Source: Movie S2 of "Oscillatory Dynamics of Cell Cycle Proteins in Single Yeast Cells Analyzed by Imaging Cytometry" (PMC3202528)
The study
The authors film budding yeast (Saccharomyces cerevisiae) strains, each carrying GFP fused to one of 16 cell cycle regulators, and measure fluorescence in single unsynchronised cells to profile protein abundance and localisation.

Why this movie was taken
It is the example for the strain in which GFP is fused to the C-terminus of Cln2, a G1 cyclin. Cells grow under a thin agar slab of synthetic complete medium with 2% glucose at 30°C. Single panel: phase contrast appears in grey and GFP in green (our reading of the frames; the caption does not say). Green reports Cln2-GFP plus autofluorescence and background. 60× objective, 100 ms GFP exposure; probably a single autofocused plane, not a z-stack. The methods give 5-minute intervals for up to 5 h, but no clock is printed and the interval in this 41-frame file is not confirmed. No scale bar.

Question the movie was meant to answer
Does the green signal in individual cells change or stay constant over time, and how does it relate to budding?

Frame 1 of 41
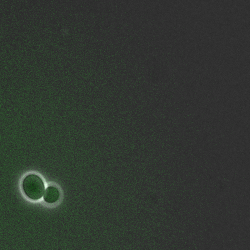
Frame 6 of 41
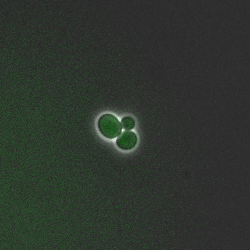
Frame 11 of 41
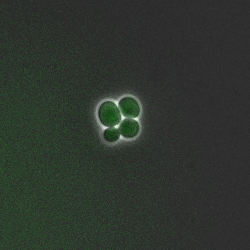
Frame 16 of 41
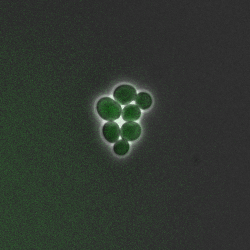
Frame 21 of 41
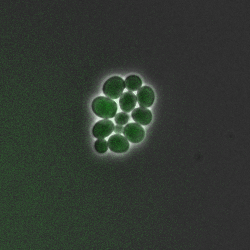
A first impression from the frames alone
The founder's daughters bud almost together with her, with little daughter delay, while another lineage shows a long delay. Seen: the bud that emerged at frame 4 makes its own bud at frame 13, while the founder's next bud is first seen at frame 12. The two therefore restart within one or two frames of each other. The inner cell, first seen as a bud at frame 12, is raised in Cln2-GFP by frames 15-16. One of the two frame 17 buds lies against its edge, about five frames after it was born and in the same frame as the founder's own bud. By contrast, the first daughter's bud (frame 8) has no likely bud until about frame 19. This weakens the summary's view of a general first-cycle delay. The founder's own bud-to-bud interval over frames 4-12 was also long (7-8 frames), so the nine-frame figure mostly reflects a slow early cycle. Known: daughter G1 length depends on birth size and on Ace2/Ash1. Inference: an unusually large mother may make buds large enough to pass Start almost at once, so the asymmetry would depend on mother size. Inner-side buds surface late and parentage is inferred.

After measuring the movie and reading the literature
Some yeast daughters bud almost alongside their mothers
In one growing yeast colony, four of eight newborn daughters started their next cell cycle within about one frame of their mother while three lagged by four frames or more; this spread fits known yeast behaviour, and neither mother size nor daughter size explained it here.

Budding yeast divides unequally, and daughters usually wait longer than mothers before budding. The first reader saw the founder's daughters bud almost with her while another lineage waited, and proposed that a large mother makes buds large enough to skip the wait.

What could not be tested comes first: the movie has no neck marker, no volume and no mutants, so cause is untested and inner parentage is inferred.

The timing is real. Buds appear at the stated frames, and Cln2-GFP, which the paper places at bud emergence, gives an independent clock. The founder peaks at 4-5, 11, 16, 21 and 25-26. Her first daughter peaks at 12 and the inner cell at 17, each one frame after her. The lower-left cell does not peak until 18-20, about five frames after its mother. At 16-17 only founder and inner cell peak, so the two frame 17 buds are best given to them. The frame 14 bud beside the lower-left cell belongs to its mother, which is brightest then.

Extending to eight daughters, four restart within one frame of the mother, one at two, and three at four or more. Three of four founder daughters are fast; the other is one of the frame 17 buds, neither of which clearly peaks before 26. A small early blip in one of them is probably spillover but is not excluded. Conversely, the uppermost cell's second daughter restarts with her mother. The founder's early cycle was less slow than it looked: 6.5 frames between Cln2 peaks, because her second bud was hidden at first.

The size explanation fails its test. In six daughters lag seemed to fall with mother area (rho -0.81), but with eight this disappears (rho -0.23 or -0.15, p above 0.5), and daughter area predicts nothing either. The fast inner cell was smaller than slower daughters. Eight cells and flat areas cannot exclude a moderate volume effect.

First buds of two new mothers were slow and their second buds faster, but this is two pairs, with one founder daughter and possibly a Net1 pair against it.

In the Net1 movie, by eye, two clear pairs and one ambiguous pair restart one to two frames apart, so close restart is not peculiar to this founder or to Cln2 tagging.

The source paper tabulates CLN2 mothers at 80.7 min and daughters at 118.8 min with substantial spread; the ratio here is similar. The nearest paper opened, PMC2756959, gives a size-matched delay of about 8 min in glucose and ties it to birth size and Ace2/Ash1. What remains is an illustration of known variation in one colony.

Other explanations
(a) A large mother makes large buds that pass Start at once (first reader). The direct test came out against it: over 8 daughters, lag against mother area rho -0.23 (p 0.57) or -0.15 (p 0.74), depending on which frame 17 bud is the founder's; against daughter area at the mother's restart -0.14 (p 0.75) or -0.39 (p 0.34); at its own Start 0.33 (p 0.41) or 0.02 (p 0.96). A first pass on 6 daughters gave mother area rho -0.81, p 0.05, which vanished once the founder's third and fourth daughters were added. Fast B2 was 168 px at restart and 214 px at Start; slow B1b 200 and 249; slow LL 190 and 230. FOR: 3 of 4 founder daughters are fast. n = 8 cannot exclude a moderate effect, and volume is unmeasured. About 0.12.
(b) Bud order: first buds of new mothers slow (LL 5, B1b 4; 2 of 2), their second buds faster (2 and 0). AGAINST: the founder's slow third daughter; in Net1 the small partner's bud of frame 14 seems to restart within 1-2 frames of it, though that cell's history is unknown and the inner buds are ambiguous. About 0.15 as a contributor.
(c) Wrong parentage of buried buds. AGAINST: B2's own Cln2 peak at 17 does not depend on bud contact. About 0.1 for B2.
(d) Late detection shortens apparent birth-to-bud time. It happens, but timing from the mother's peak still gives B2 6 frames. About 0.15 as main cause.
(e) Cln2-GFP strain effect. AGAINST: CLN2 cycle times resemble other strains; Net1 shows small lags. About 0.1.

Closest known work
Nearest: PMC2756959 (opened, passages). Daughter delay depends on birth size and on Ace2/Ash1 through CLN3; size-matched delay 8+/-1 min in glucose, 87+/-9 min in glycerol/ethanol; mother-daughter pair differences are in its supplementary figures (not opened). Same: variable daughter delay, small in glucose. Differs: Whi5 and a size reporter, many cells, mutants.
PMC6303054 (opened, passages): giant mothers make larger daughters with constant bud duration. Same: the premise of the first reader's inference. Differs: optogenetically enlarged cells; passages read do not report paired restart times.
PMC3202528 (source, opened): median cycle times with spread.
Hartwell and Unger 1977 is cited in PMC6303054 but was not opened.
Left as new: only pair-by-pair lags for eight daughters in one colony, an illustration of known variation.

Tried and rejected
Mother-area correlation in six daughters (rho -0.81) was rejected after extending to eight; mother areas were picked by hand from the tables. A first segmentation lost cells with broken halos and was redone with closing. Nearest-neighbour tracking swapped LL and the two frame 17 buds and lost several cells at frame 24, so those were tracked by hand-placed centres. No repeated frames: every frame-to-frame difference exceeded 3.8 grey levels. Green is clipped to zero at the right with a gradient at the left, so a background surface was fitted. Giving the frame 14 bud to LL was rejected because D0 peaks at 14. Movies S1 and S3 were rejected as replicates (same fields). The Net1 lags were judged by eye, not measured blind. Six literature searches found no paper devoted to first against second daughters of one yeast mother; titles and abstracts only.

